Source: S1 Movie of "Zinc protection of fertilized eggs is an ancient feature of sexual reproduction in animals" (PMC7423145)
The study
The authors use eggs of several animals, mainly the African clawed frog Xenopus laevis, to ask whether zinc leaves the egg at fertilization or activation, and whether zinc outside the egg affects fertilization and early development.

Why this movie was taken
It is the live imaging of X. laevis eggs before and after sperm are added. Two eggs with their jelly coat removed sit in dilute Ringer's solution (MR/3) with 50 µM FluoZin-3, a fluorescent zinc indicator that does not enter cells, so green reports zinc outside the eggs. Left panel: FluoZin-3 fluorescence; right panel: bright-field of the same field. The large dark ovals are the eggs; an envelope lies just outside each egg's plasma membrane. Confocal microscope, 5× objective. By the methods, sperm were pipetted near the eggs 1 min after imaging began, with images every 3–5 s. The printed clock runs from 0 to 520 sec (the caption says minutes); whether 0 is the start of imaging or sperm addition is not certain. No scale bar.

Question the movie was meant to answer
Does extracellular zinc signal change around the eggs after sperm are added and, if so, when and where, and how does it relate to any visible change in the eggs or their envelopes?

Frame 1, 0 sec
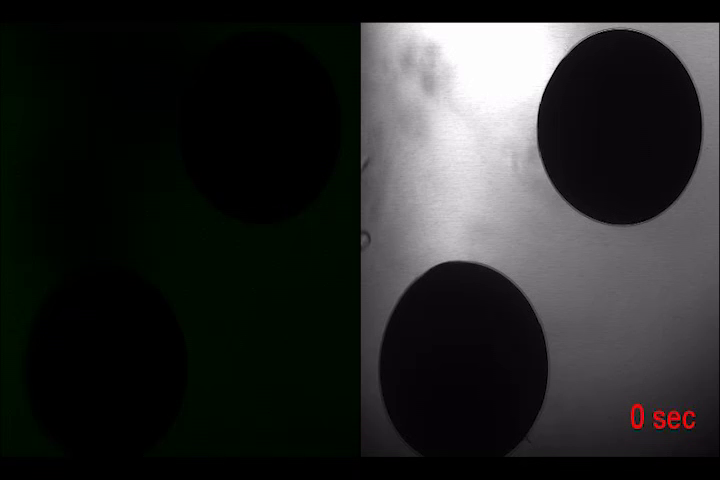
These two frog eggs are at rest, with no sign yet of activation. A mature *Xenopus* egg waits in metaphase II arrest, packed with yolk and pigment that make it opaque in bright-field. Just beneath its plasma membrane lies a layer of cortical granules, and just outside it sits the vitelline envelope, a glycoprotein coat that sperm must cross. From other work, sperm entry starts a calcium wave that sweeps across the egg over minutes and drives the granules to fuse with the membrane. Their contents convert the envelope and lift it away, making a slow block to further sperm. Mammalian eggs also expel zinc at activation, and the question is whether frog eggs do too; cortical granules would be a plausible store.

FluoZin-3 stays in the medium, so it can report only zinc that has left the egg, not zinc held inside. Here it gives a faint, nearly even background, with the eggs as dark silhouettes that exclude the dye and no bright rim at either surface. The envelope shows as a thin border hugging each egg, so little or no perivitelline space has opened. Neither zinc release nor envelope lifting is detectable. Sperm cannot be made out at this magnification, so their presence is unresolved.

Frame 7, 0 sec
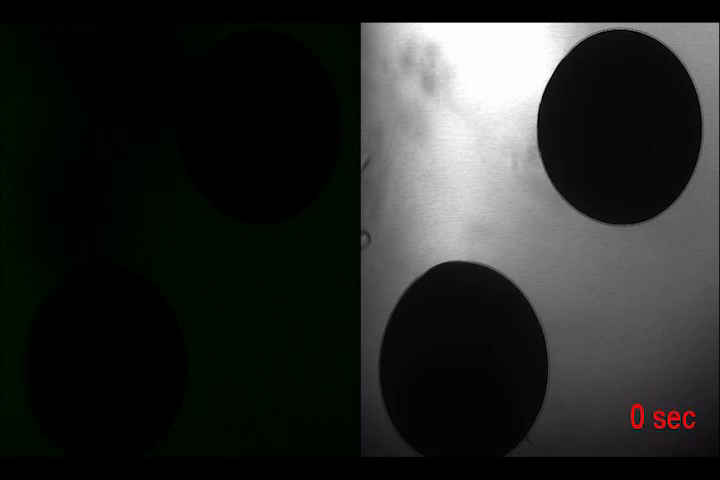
Nothing new about the eggs can be read here, because this is the same recorded moment held on screen rather than a later one. It therefore adds no evidence that either egg has stayed quiet over time.

What this moment does offer is a baseline. Neither egg is leaking zinc at a level the dye can detect, as it might if dejellying had damaged the surface, so a later rise at an egg's edge could be read against a steady background. Each envelope still hugs its egg, with no perivitelline space. The baseline says nothing about how much zinc the eggs hold inside, nor whether sperm have arrived, because even a sperm that had just fused would probably need longer before cortical granule exocytosis became visible at this scale.

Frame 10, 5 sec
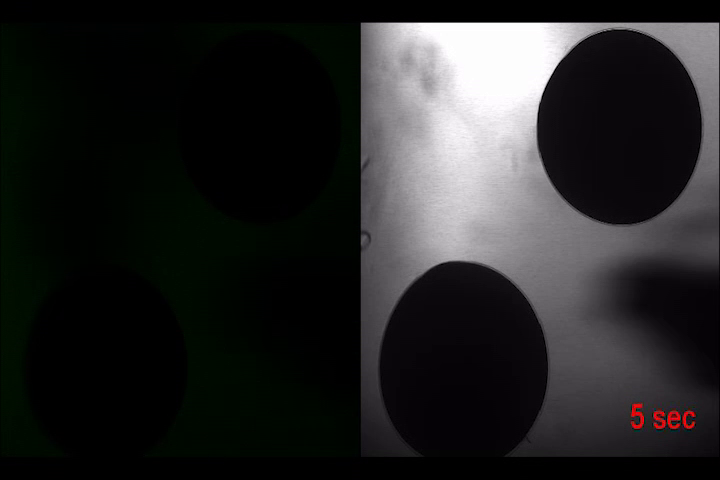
The eggs are probably receiving sperm now, and neither has responded yet. A blurred, out-of-focus shadow has entered the medium between and beside them. It is far too large and sudden to be anything the eggs made, and is most likely the pipette tip delivering the sperm suspension. If so, the printed clock starts close to insemination rather than a minute before it, although the sperm themselves cannot be resolved.

Both envelopes still hug their eggs, and FluoZin-3 shows no bright rim, so there is no sign of cortical granule exocytosis or zinc release. That fits the biology: sperm must still swim to the egg, bind and penetrate the envelope, and fuse with the plasma membrane before a calcium wave can begin. The faint dimming of FluoZin-3 near the shadow is probably the tip displacing or blocking dye, not a fall in zinc. Handling has also not visibly triggered either egg so far.

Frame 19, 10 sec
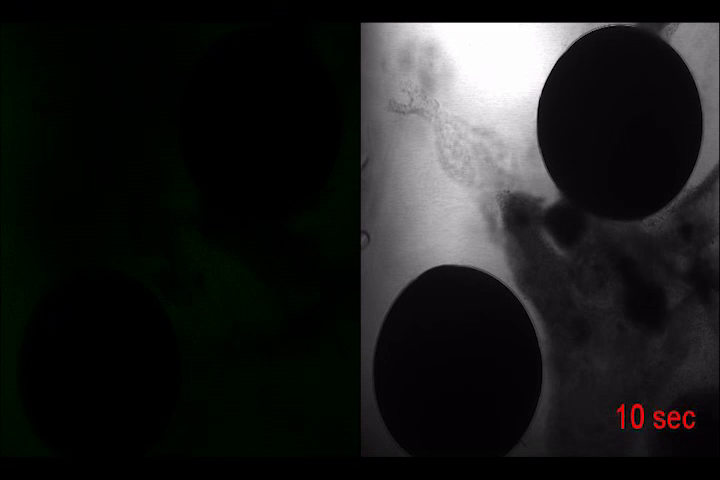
The eggs have now been inseminated. Within one 5-s step, a dense, clumpy suspension fills the space between them and reaches the surface of both. It is probably minced testis, with the dark lumps being tissue fragments and the haze crowded sperm, though single sperm are still unresolved. This supports reading the earlier shadow as the delivery pipette and places sperm addition between 5 and 10 sec on this clock. Both eggs are nudged slightly apart without changing shape, as expected from the injected flow rather than from contraction of the egg cortex.

Neither egg shows activation: no FluoZin-3 rim marks its surface, and no envelope has clearly lifted, though the cloud hides part of each border. The weak, patchy FluoZin-3 signal within the cloud is probably uneven mixing, or a little zinc carried in with the suspension. Sperm could now begin binding the envelopes, but contact alone need not mean fusion has occurred.

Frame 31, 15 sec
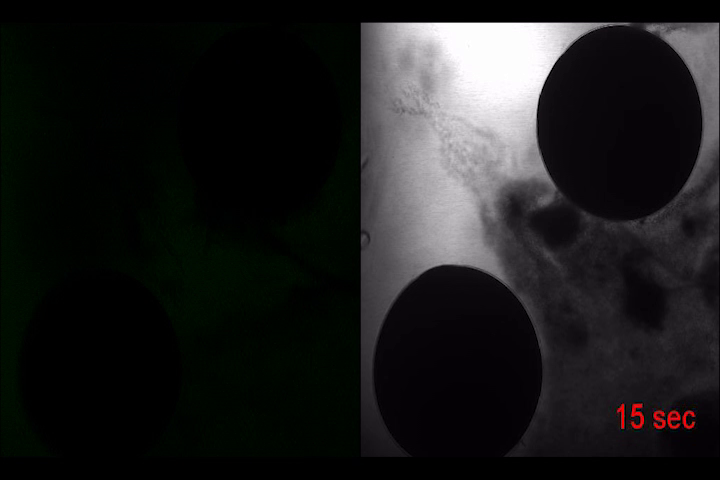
Both eggs remain unactivated while the sperm suspension settles around them. The tissue clumps between the eggs have drifted a little and the cloud's edge has curled and loosened near one egg, but the eggs themselves have kept their position and shape. Because lumps and haze shift together, residual flow from the injection probably explains this movement. Sperm swimming is still unresolved, though in frogs the drop to a dilute medium such as MR/3 is known to switch on motility, so sperm are probably dispersing from the clumps.

FluoZin-3 remains faint, with patches that shift along with the suspension and no rim following either egg's surface. That fits mixing and shading by the fragments better than zinc release from an egg. Where the borders are clear, the envelopes still hug the eggs, so cortical granule exocytosis is not evident. A sperm could already have fused and depolarized the membrane, the fast block to polyspermy, but neither readout here would detect it.

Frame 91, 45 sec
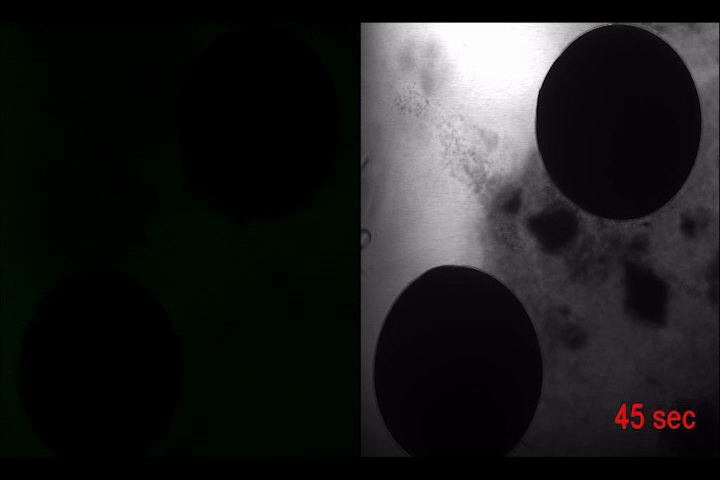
The sperm suspension is spreading out around two eggs that still show no activation. Over these 30 s the curled streaks between the eggs blur into a smoother haze, which fills the gap beside the nearest clump and reaches a little farther along the upper egg's flank, while the large tissue fragments barely move. Bulk flow has therefore mostly died down. Passive diffusion of objects as large as sperm would be far too slow to erase the streaks, so swimming sperm probably contribute, along with weak residual currents and settling, though no individual sperm is resolved.

FluoZin-3 has also become more even, with the earlier dark streaks fading and no rim appearing at either egg, which supports mixing and shading as their cause. The envelopes remain close to both eggs. About 35 s after insemination, the eggs are probably still in the latent period of sperm binding, envelope penetration and fusion; an early calcium wave would be invisible here.

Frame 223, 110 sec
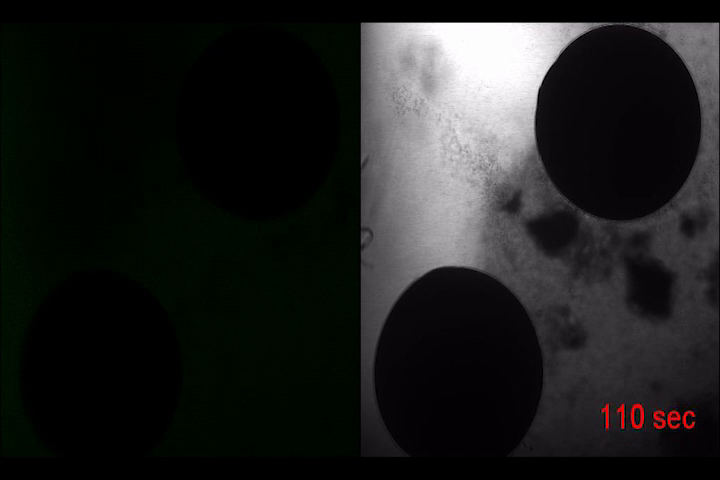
Both eggs still show no activation about 100 s after insemination. Neither has changed shape, no perivitelline space has opened beneath either envelope, and FluoZin-3 shows no bright rim, so any cortical granule exocytosis or zinc release remains below detection. The faint background looks slightly more even, with both eggs as plain silhouettes, as expected while the suspension keeps mixing.

The large tissue fragments hold their places, so bulk flow has almost stopped, while the haze between the eggs thins and smooths. Swimming sperm probably contribute to this, along with settling. Fine granular material lies along the upper egg's envelope beside the fragments, but whether it includes bound sperm is unresolved.

The continued quiet shows that contact with the suspension does not immediately trigger zinc release. The eggs may be awaiting fusion, or a calcium wave may already have begun unseen. In other work, jelly components help frog sperm fertilize, so removing the jelly could lengthen this delay.

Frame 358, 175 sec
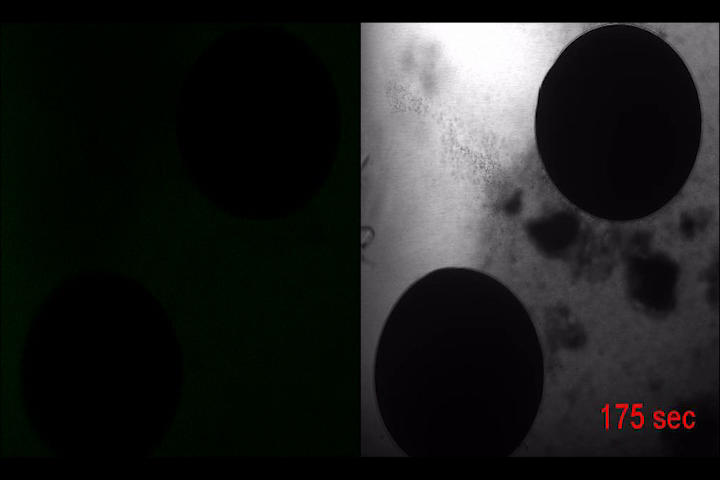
Neither egg visibly responds over these 65 s, about 165 s after insemination. FluoZin-3 stays at its faint background with no rim or local bright patch at either surface, both envelopes still sit close to their eggs, and neither egg changes shape. The tissue fragments shift only slightly and the haze thins a little more, which fits weak drift and settling, with sperm perhaps still dispersing.

FluoZin-3 should bind free zinc quickly compared with the imaging interval, so a slow dye probably does not explain the quiet; more likely little or no zinc has yet left the surfaces in view. The eggs are opaque, however, so exocytosis starting at a small site on a hidden face could be missed. In other work on frog eggs, granule fusion follows the calcium wave outward from the sperm entry site, so a first signal might well be local. Whether either egg has fused with a sperm remains unresolved.

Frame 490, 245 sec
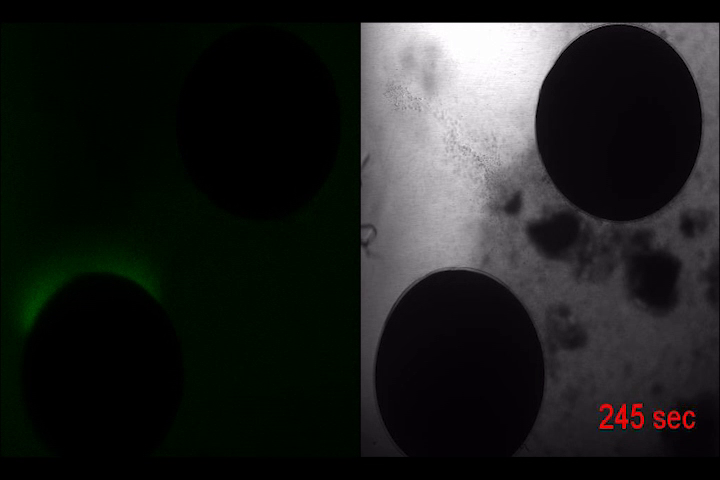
The lower egg has now activated and is releasing zinc in a wave. FluoZin-3 first brightens at one small spot on its surface at about 190 sec, roughly 3 min after insemination, then spreads along the egg in both directions. For a dejellied egg about 1.4 mm across (PMC13669407), each front covers about 0.7 mm in 55 s, or 11-12 µm/s. That is close to the roughly 10 µm/s of fertilization calcium waves in this species (PMC4227238), so the first spot probably lies near sperm entry, with calcium triggering cortical granule exocytosis as it travels. Zinc diffusing from one point would spread too slowly and weakly to explain the bright fronts hugging the surface; diffusion better explains the hazy halo outside.

The envelope starts to lift soon after. A thin pale gap opens over the first-activated surface by about 210-220 sec, then over its neighbours, each roughly 15-20 s after zinc leaves that patch. Lifting therefore seems to travel as a second wave close behind release. The upper egg stays silent in the same medium, which argues against zinc from the sperm suspension.

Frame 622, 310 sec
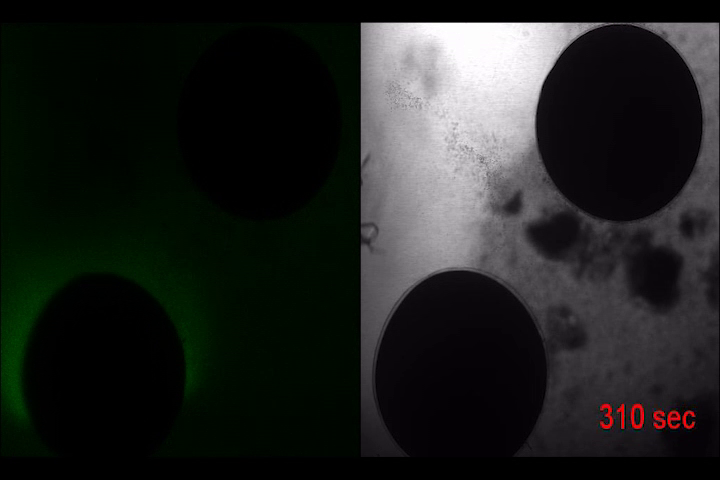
The lower egg's zinc wave is travelling on around its body toward the far side. The two FluoZin-3 fronts have moved steadily down opposite flanks, covering roughly another 0.7 mm in 65 s if the egg is about 1.4 mm across. The nearly unchanged speed of about 11 µm/s supports a regenerative calcium wave driving release, since spread by diffusion would slow with distance.

FluoZin-3 is now brightest near the fronts. Most surface behind them has dimmed, typically to about 60-75% of its peak within a minute, while the halo outside has widened, though the very first patch has hardly dimmed. Release at each patch is therefore probably strongest as the front passes, as expected if it empties its granules once, but a slower later leak cannot be excluded because zinc clears slowly from beside the egg.

The pale gap beneath the envelope has followed the fronts down both flanks and still trails zinc release by about 15-20 s. That fits other granule contents modifying the envelope and drawing in water. The upper egg remains silent about 300 s after insemination, with its envelope still close, so zinc drifting from its neighbour has not visibly activated it.

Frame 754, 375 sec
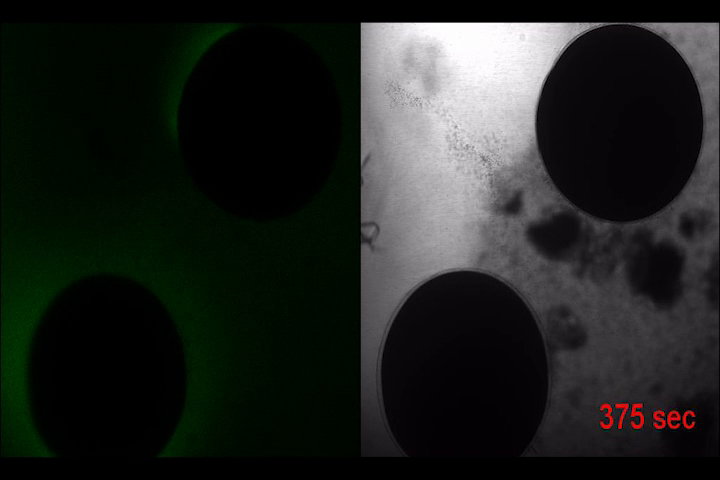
The upper egg has now activated too, about 145 s after its neighbour. FluoZin-3 brightens at its outer flank at about 335 sec, then spreads both ways along the surface, covering roughly 0.5-0.6 mm each way by 375 sec if the egg is about 1.4 mm across. The pace resembles its neighbour's, so probably a second calcium wave is driving exocytosis. It starts away from both the tissue fragments and the surface nearest the lower egg, where FluoZin-3 had risen by only a tenth or less of what release now gives. A separate sperm entry is therefore more likely than triggering by the neighbour's zinc, and the different delays probably reflect when each egg fused with a sperm.

The upper egg's envelope is already starting to lift. A thin pale gap opens over the first-activated shoulder by about 365 sec, again some tens of seconds or less behind zinc release. The lower egg's bright fronts have passed toward its far end and out of view, leaving a dim halo that spreads as zinc diffuses away. Its surface now stands clear of the envelope along the flanks as well, as the perivitelline space fills.

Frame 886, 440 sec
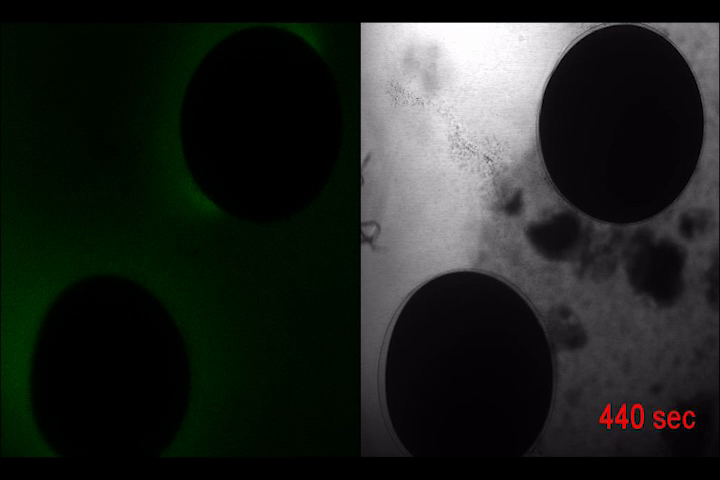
The upper egg's zinc wave is now sweeping around its body, repeating what its neighbour did. The FluoZin-3 signal splits into two bright fronts, one travelling down the flank toward the tissue fragments and the other over the opposite end, while the first-activated surface between them dims partly and its halo widens. Each front covers roughly 0.65-0.8 mm in 65 s if the egg is about 1.4 mm across, so the speed stays near 11 µm/s. That again fits a regenerative calcium wave.

The pale gap over the upper egg's first-activated flank has widened and is spreading both ways behind the fronts, so its envelope is lifting patch by patch about 15 s after release. The lower egg has drawn farther from its envelope on its outer flank. Egg and coat drift sideways together, and the egg also recedes and shifts inside the coat, as expected once the perivitelline space frees it. Its zinc halo keeps spreading, with no second burst visible.

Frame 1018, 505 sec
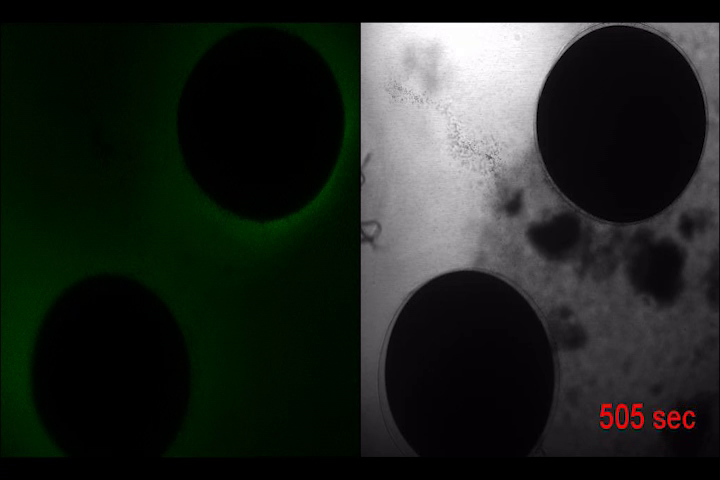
The upper egg's zinc release has now reached the side opposite where it began, so the wave has almost completed its circuit in view. FluoZin-3 fronts keep their speed of about 11 µm/s until each has gone some 135-145° around the egg, at about 480-485 sec.

The remaining arc, about a fifth of the circumference, then brightens almost together from about 490 sec, all of it within roughly 10 s. Fronts at the earlier speed would need about 40 s to close it, and zinc diffusing from them would cover only about 0.1 mm in that time. Probably the calcium wave also crosses the cytoplasm: a straight path through a 1.4 mm egg in about 155 s needs only about 9 µm/s, and would strike the far cortex over a broad area at nearly the same moment. Cortex outside this optical section could also have carried the wave ahead.

The upper egg also broadens slightly, perhaps as its cortex changes tension, while its envelope gap follows the fronts around more of its edge. The last arc has not yet lifted. The lower egg keeps its raised envelope and diffuse halo without a second burst, so each egg shows one release.

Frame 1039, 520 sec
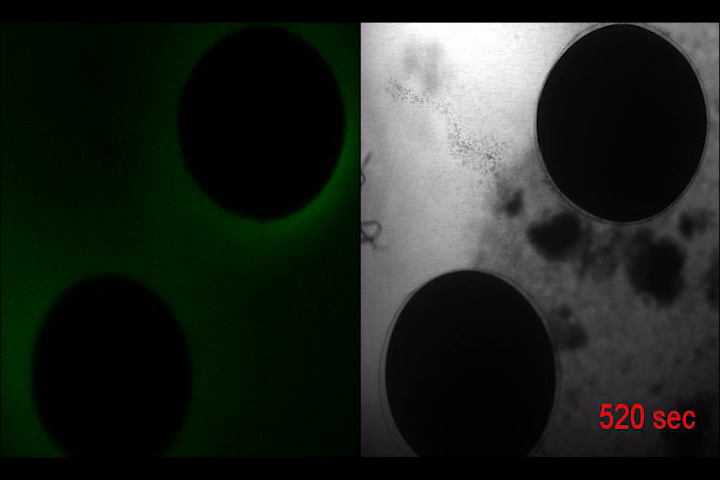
The upper egg is finishing its zinc release, and its envelope now lifts on the last-activated side. Over these 15 s no new surface lights up, but FluoZin-3 along the last arc keeps brightening until about 515 sec and then levels off as its halo broadens. Exocytosis there probably continued for some 20 s. Small zinc-dye complexes could diffuse roughly 0.1 mm in this time, so spreading of released zinc explains the wider halo.

At 505-510 sec that side's envelope still hugs the egg; by 520 sec a thin pale gap runs along the whole arc. It opens almost together, about 25-30 s after the arc's nearly simultaneous zinc release, so lifting again copies the timing of release. The lower egg stays apart from its raised envelope in a diffuse halo, with no second burst.

Both eggs thus show the same order: a latent period, one travelling zinc release, then envelope lifting close behind it. Cortical granules are the likely source, but this movie images neither them nor calcium. The expelled zinc may help modify the envelope or impair late sperm, which needs separate tests.

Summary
A mature frog egg waits for sperm with secretory cortical granules docked beneath its membrane. Here a suspension, probably minced testis, reached both eggs between 5 and 10 sec, but neither visibly responded through 175 sec. At about 190 sec the lower egg began releasing zinc at one spot. FluoZin-3 then brightened along both flanks at roughly 11 µm/s, assuming a 1.4 mm egg, and the fronts passed out of view by about 360 sec. The upper egg repeated this from about 335 sec; its fronts kept that speed until about 480-485 sec, then the opposite side lit up almost together by 500 sec.

Behind each front the signal dimmed partly and spread as a halo, so release at each patch was probably strongest as the front passed, though a slower leak cannot be excluded. The envelope separated from the egg as a second wave, mostly 15-20 s behind zinc release at each patch. From other work, a sperm-triggered calcium wave travels at about 10 µm/s (PMC4227238) and drives granule exocytosis, whose contents convert and lift the envelope. That mechanism fits both eggs, although neither calcium nor granules were imaged.

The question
Yes: extracellular zinc rises around both eggs after insemination, as a travelling wave at the egg surface. The movie answers when and where clearly for these two eggs. The frames at 0-175 sec show quiet surfaces; 245 and 310 sec show the lower egg's wave; 375-505 sec show the upper egg's; 520 sec shows its release ending. Release precedes visible envelope lifting locally, by about 15-20 s over most of both eggs and 25-30 s on the upper egg's last side.

The cause is answered only partly. Sperm entry is not resolved, no sperm-free eggs are shown here, and the clock's unit conflicts with the caption, although steps of 5 sec fit the stated imaging interval. Companion movies help: eggs given ionomycin show a similar FluoZin-3 rise, so the egg's own response can suffice, and with the chelator TPEN an egg's envelope lifts after sperm addition with no bright rim. The rim therefore reports zinc, and lifting probably does not need free zinc outside. The zinc's source, amount and function remain open, and whether either egg developed is not shown.

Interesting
1. The upper egg activated about 145 s after its neighbour, at a site about a quarter turn from its nearest point, where FluoZin-3 had barely risen. Neighbour-derived zinc therefore probably neither triggered it nor prevented activation at the dose it received. Confidence is moderate, because sperm may have fused before that zinc arrived. Adding sperm after calibrated zinc doses, or with a chelator, would test this.

2. The upper egg's last arc, about a fifth of its circumference, brightened within about 10 s, whereas surface fronts would need about 40 s to close it. A calcium wave crossing the cytoplasm at about 9 µm/s would arrive at the right time; cortex outside the section is another route. Confidence is low with one egg. Fast volumetric imaging of calcium and zinc together would help.

3. Zinc halos spread beyond the envelopes, even before lifting is visible, so the coat appears permeable to zinc or its dye complex. Zinc might then reach sperm outside as well as the coat itself. Confidence is fairly high for passage, low for function. Isolated envelopes before and after activation could be tested for zinc permeability and binding.

